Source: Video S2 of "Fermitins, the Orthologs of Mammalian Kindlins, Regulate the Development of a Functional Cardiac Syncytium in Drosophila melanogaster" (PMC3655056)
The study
Fermitin 1 and Fermitin 2 (Fit1, Fit2) are the fly orthologs of the mammalian integrin-binding protein Kindlin-2. The authors use RNAi in heart muscle cells, switched on by the Hand-Gal4 driver, and test what these genes do in the structure and beating of the adult heart.

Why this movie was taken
It belongs to a set of four comparing the beating hearts of different genotypes. This fly comes from w1118 crossed with UAS-Fit1 VDRC: it carries the Fit1 RNAi construct but no Hand-Gal4 driver, and serves as a control. Adult females aged 5 to 7 days were opened from the ventral side in artificial haemolymph to expose the heart, which lines the dorsal cuticle; abdominal segments A2 and A3 were filmed. Single greyscale videomicroscopy view, with no fluorescent marker described. 300 frames, a 10 s sequence (about 30 frames per second). No scale bar or clock; the direction of the head is not stated.

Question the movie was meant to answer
How does the heart wall move over time in this genotype, in rate, extent and coordination between regions?

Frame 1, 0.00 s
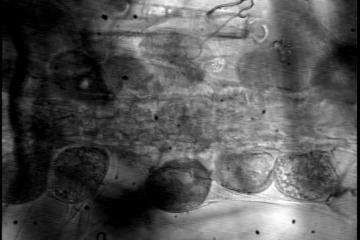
The fly heart is a muscular tube along the dorsal midline, its wall made of paired cardiomyocytes that enclose a lumen. In adult flies, their circumferential myofibrils narrow the tube in systole and push haemolymph along it. In diastole the wall relaxes, helped by elastic recoil and the suspending alary muscles, and haemolymph re-enters through valved ostia. The beat is myogenic, so it can continue in this opened abdomen.

Here the tube crosses the field as a broad band, flanked by large rounded cells, most likely the pericardial nephrocytes that filter haemolymph beside the heart. The fine striations running along the tube probably belong to the longitudinal muscle layer known to cover its ventral face [PMC10822924], which the dissection turns toward the viewer. Thin branching tracheae lie off to one side.

Kindlins help activate integrins, which anchor muscle to matrix, and in fly heart they might also support the contacts between cardiomyocytes. This control carries the Fit1 hairpin without a driver, so Fermitin should be near normal and the beat should provide the reference for rate, extent and coordination.

The wall appears continuous, with no obvious gap. The nephrocytes along one flank stand clear of it and the longitudinal fibres are indistinct, which would suit a shortened, contracted tube, but one frame cannot establish the phase.

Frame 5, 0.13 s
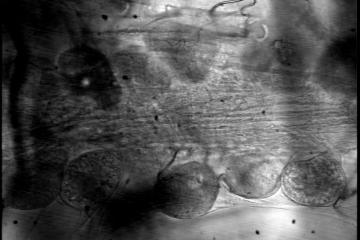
The heart is relaxing and refilling, and it completes most of this movement within about 0.1 s. The nephrocytes of both rows are carried away from the midline, and along one flank the striated wall also spreads over their inner edges. These cells shift together along the tube's axis as well, so they are mechanically tethered to the heart, and neighbouring stretches of wall move nearly in step. As cardiomyocyte tension falls, elastic recoil and alary pull would widen the lumen and draw haemolymph in, although no ostium is seen opening.

The longitudinal fibres sharpen as the wall spreads, probably because the ventral face rises into focus, so part of the apparent widening could be movement in depth. Displacement is fastest over the first 0.07 s or so, then slows almost to a pause, as expected on reaching diastole. The heart therefore began the record contracted, near full systole.

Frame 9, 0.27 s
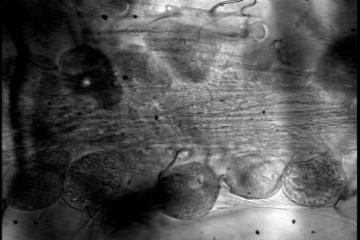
The heart rests here, holding its expanded state up to 0.27 s. From 0.13 s the longitudinal fibres, the wall and most nephrocytes barely shift. This plateau supports reading the earlier spreading as relaxation that ended in diastole: the cardiomyocytes are probably at low tension, with elastic recoil and alary pull balanced by the stretched wall.

Filling has a short tail. The nephrocytes at one end of the field are almost still from the start of the interval, while a cell at the other end keeps creeping outward, more slowly each frame, until it too is nearly at rest by 0.27 s. The last part of relaxation is therefore slightly later or slower in that region, perhaps because activation reached it later or because its wall has further to travel.

The two rows do not approach each other and the fibres stay crisp, so no part of the visible wall has begun to contract. Systole, and with it a beat rate, is not yet established.

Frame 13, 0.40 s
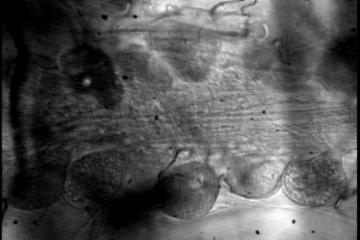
The heart stays in diastole through this interval, although the whole preparation is briefly jolted. Between about 0.30 and 0.40 s the wall, the nephrocytes on both sides and the tracheae beyond the heart all jerk to and fro together, by roughly a tenth of the distance nephrocytes moved during the opening relaxation. Contracting cardiomyocytes would instead draw the two nephrocyte rows toward each other, and the tracheae would not follow them equally. A vibration or touch to the dish, or a focus adjustment, is the likeliest cause, not a beat.

The longitudinal fibres soften, most at 0.37 s, and oblique striations, possibly deeper cardiomyocyte myofibrils, become easier to see. The tracheae blur at the same moment, so this too reflects the jolt and a shift in focus and not the wall withdrawing in depth. By 0.40 s the fibres are partly sharp again and the wall is as wide as before.

With no new systole since the contracted opening state, the cycle must last longer than 0.4 s.

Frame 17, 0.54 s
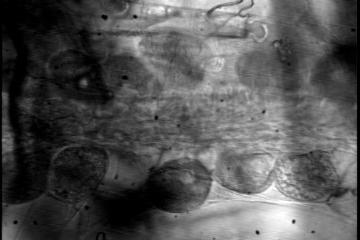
The heart contracts clearly here, most of it between about 0.43 and 0.50 s, and then nearly holds its shortened state to 0.54 s. At 0.43 s striated wall still lies over the inner parts of the nephrocytes; within two frames both margins draw toward the midline, baring those cells and opening a gap beside the opposite row. Shortening of circumferential myofibrils in the paired cardiomyocytes would narrow the lumen this way and probably expel haemolymph, though no flow is visible. The ventral longitudinal fibres lose their crisp alignment as the wall moves in depth, while the tracheae beyond the heart stay in focus.

Nephrocytes of both rows are pulled inward and also along the tube's axis, again showing their tethering. Those at one end settle perhaps a frame before those at the other, which might reflect a conducted wave but is barely resolved.

The opening state was similarly contracted, so the first cycle lasts about 0.5 s. One cycle gives only a provisional rate.

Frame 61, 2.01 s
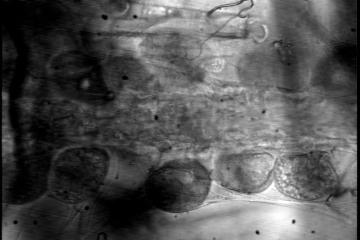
The heart is beating rhythmically: the three cycles since 0.54 s average about 0.50 s, and the one resolved here, between full contractions at about 1.50 and 2.01 s, lasts about 0.51 s, or just under two beats per second. After 1.50 s the cardiomyocytes relax. The ventral wall spreads over the inner edges of the nephrocytes mostly by 1.61 s, and its longitudinal fibres sharpen. It then stays spread until about 1.87 s, a diastolic pause filling roughly half the cycle, when myofibril tension is probably low and the wall held open by recoil and alary pull. Contraction follows within about 0.14 s.

The nephrocytes slide along the axis and return nearly to their 0.54 s positions, so their tethering behaves elastically. The contracted width is also similar to that at 0.54 s, suggesting reproducible shortening, as expected with Fermitin near normal.

The contraction is not quite simultaneous. At 1.94 s nephrocytes at one end have already set off while one at the other end still holds its diastolic place, and at 1.97 s that cell is blurred in mid-movement. The delay is about one frame, as if activation were conducted along the tube.

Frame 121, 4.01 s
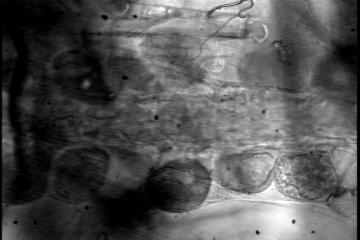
The heart keeps the same working rhythm: the four cycles since 2.01 s average about 0.50 s, and the last of them, leading to the contraction at 4.01 s, takes about 0.51 s. After the contraction near 3.5 s the wall spreads mostly between 3.55 and 3.68 s, rests in diastole until about 3.88 s, then narrows again by 4.01 s to much the same width as at 2.01 s. Stroke and filling are therefore reproducible over several beats, as expected for anchored muscle with Fermitin near normal.

While the wall moves, at 3.55 and 3.95 s, fine transverse striations appear along one margin. They are probably the cardiomyocytes' circumferential myofibrils, brought into focus as the longitudinal layer shifts in depth.

The regional lag repeats: at 3.48 and 4.01 s nephrocytes at one end are sharp and settled while a nephrocyte at the other end is still blurred, and relaxation at 3.61 s shows the same order. A conducted wave crossing the field in about one frame would explain this, though local depth movement could contribute.

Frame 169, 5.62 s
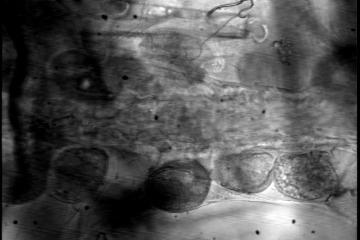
The heart has slowed slightly while keeping its stroke. The three cycles since 4.01 s last about 0.55, 0.53 and 0.52 s, against about 0.50 s before, so the longest comes first and the rate then partly recovers. In the last of them the cardiomyocytes relax mostly by 5.22 s, stay spread until at least 5.48 s, and narrow the tube again by 5.62 s to nearly the same contracted width. A change of a few hundredths of a second with no missed beat probably reflects small drift in a myogenic pacemaker, and there is no sign of dilation or weakening in this control.

The regional lag now looks firmer. At 5.15 s the leading-end nephrocytes are already blurred by motion while one at the other end keeps its outline; by 5.22 s the leading cells have settled and that cell is blurred. It was sharp in full contraction at 5.12 s, so its blur at 4.01 s was not permanent defocus. Activation and relaxation probably spread along coupled cardiomyocytes, although a depth difference could add to the delay.

In diastole a hooked strand, perhaps a tracheole or connective fibre, reappears between wall and nephrocyte.

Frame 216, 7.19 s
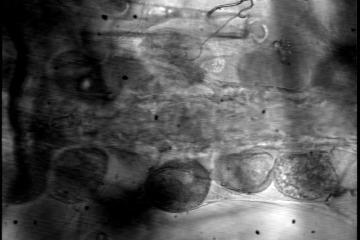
The heart's working state has not changed: 1.57 s fits three beats averaging 0.52 s, and the last, from 6.66 to 7.19 s, takes 0.53 s. The contracted wall and nephrocytes return almost to their 5.62 s positions, so the stroke shows no sign of fading and the tethering still recoils, as expected with Fermitin near normal.

The cardiomyocytes relax mostly by 6.79 s, keep the wall spread until at least 7.06 s and narrow it again by 7.19 s. Transverse striations surface along one margin during both relaxation (6.72 s) and contraction (7.12 s). This supports circumferential myofibrils passing through focus as the wall retraces its path in depth.

At 6.79 s the leading-end nephrocytes are settled while one at the other end stays blurred until 6.86 s, so the relaxation lag repeats. Contraction shows it too: at 7.12 s the leading-end nephrocyte has already moved inward and along the axis, while the one at the other end, though softened, has not left its diastolic place. The same end leads both phases, as a conducted wave would.

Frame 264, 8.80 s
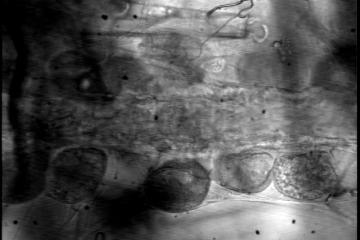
The heart is in much the same working state: 1.61 s fits three beats averaging about 0.53 s, and the last of them, from 8.26 to 8.80 s, is slightly the longest at about 0.54 s. The cardiomyocytes relax mostly by 8.39 s, leave the wall spread until at least 8.66 s, then narrow the tube by 8.80 s to almost its 7.19 s width, so the stroke shows no fading with Fermitin presumably near normal.

Conduction gains further support in both phases. At 8.33 s a nephrocyte at the leading end is more than halfway back to its diastolic position while one at the other end has covered only about a third of its path. At 8.73 s the nephrocyte at that later end still looks nearly diastolic as the leading cell blurs. The same end leading both activation and relaxation fits a wave passing through coupled cardiomyocytes, probably from a pacemaker nearer that end, though uneven movement in depth could exaggerate the lag.

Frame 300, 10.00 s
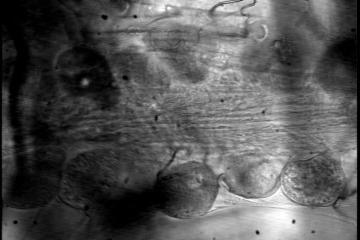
The heart ends the record with a marginally slower beat of the same form: from 8.80 s to the contracted state near 9.87 s fits two cycles of about 0.54 s, or 1.8 beats per second. The wall lies spread and nearly still from about 9.50 to 9.73 s, narrows by 9.87 s to nearly its 8.80 s width, and is largely respread by 10.00 s. The full stroke thus takes about 0.27 s, with full contraction held only briefly, and diastole fills the other half.

This single beat shows the lag in both directions. At 9.80 s the leading-end nephrocyte blurs while the one at the other end is still sharp in its diastolic place; at 9.93 s that later cell remains near its contracted position as the leading cell returns, and it is still blurred at 10.00 s. Conduction through coupled cardiomyocytes remains the likeliest cause. One control fly gives a reference of regular, near-synchronous beating, but cannot by itself show what Fermitin contributes.

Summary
The fly heart is a tube of paired cardiomyocytes. In systole their circumferential myofibrils narrow it; in diastole elastic recoil and probably alary pull widen it again. Here the heart beats regularly for 10 s. It starts in systole (0.00 s), relaxes by about 0.13 s and next contracts near 0.5 s. From there 18 cycles run to 9.87 s, averaging about 0.52 s, or 1.9 beats per second: about 0.50 s before 4 s, 0.55 s just after, 0.52–0.53 s until about 8 s and 0.54 s at the end. A full stroke lasts about 0.27 s, and diastolic rest fills the other half. Contracted positions at 2.01 and 7.19 s nearly coincide. The nephrocytes are carried with each beat and recoil, so they are tethered to the wall. The disturbance at 0.3–0.4 s was not a beat: heart, nephrocytes and tracheae jerked together and blurred, as in a vibration of the whole preparation, and it never recurs.

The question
The movie answers the question partly. Rate is clear: every beat is resolved, with no pause or missed beat. Extent is clear only relatively: both margins draw inward to a repeatable systolic width (0.54, 2.01, 7.19 s) and respread in diastole (0.40 s, nearly at 10.00 s). Fractional shortening is a ratio and needs no scale bar, but the diastolic margins are indistinct and the wall moves in depth, so I give no value. Coordination is good: all visible regions contract once per beat, one end leading by about one frame, 0.03 s (7.12, 8.73, 9.80, 9.93 s). One fly is a weak reference for rate: if filmed at the same speed, another fly of this genotype (Video S5) beats at about 3.1 per second and a w1118 fly (Video S1) at about 2.9. Neither rate nor regularity here shows what Fermitin does.

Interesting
1. The beat slows by about 5–6%, first at 4–5 s and again after 8 s, and the contracted phase lengthens by about the same fraction while the stroke amplitude persists. Pacemaker drift alone need not prolong contraction, so cooling or early decline of the preparation is possible; uneven frame timing could also contribute, since one frame appears to be missing near 0.9 s. Longer recordings with time-stamped frames and controlled temperature, across many flies, would test it.

2. The same end leads contraction in all 19 beats, in the wall as well as in the nephrocytes, and leads relaxation too. This suggests a conducted wave from a pacemaker nearer that end. The w1118 fly also shows a lag of one to two frames, so it is not peculiar to this heart. I am fairly confident of the lag, moderately of its cause, since depth movement could mimic part of it. High-speed calcium imaging with the head direction recorded, and reduced gap-junction (innexin) function, would test it.

3. In systole the nephrocytes slide toward the later-activating end, and those at that end move roughly twice as far (0.40 versus 2.01 s). Their row therefore stretches slightly. The tube may lengthen as it narrows, or be pulled by muscle out of view. The sliding is clear; the cause is a guess. Tracking labelled cardiomyocyte nuclei, before and after cutting alary or longitudinal fibres, would separate these.

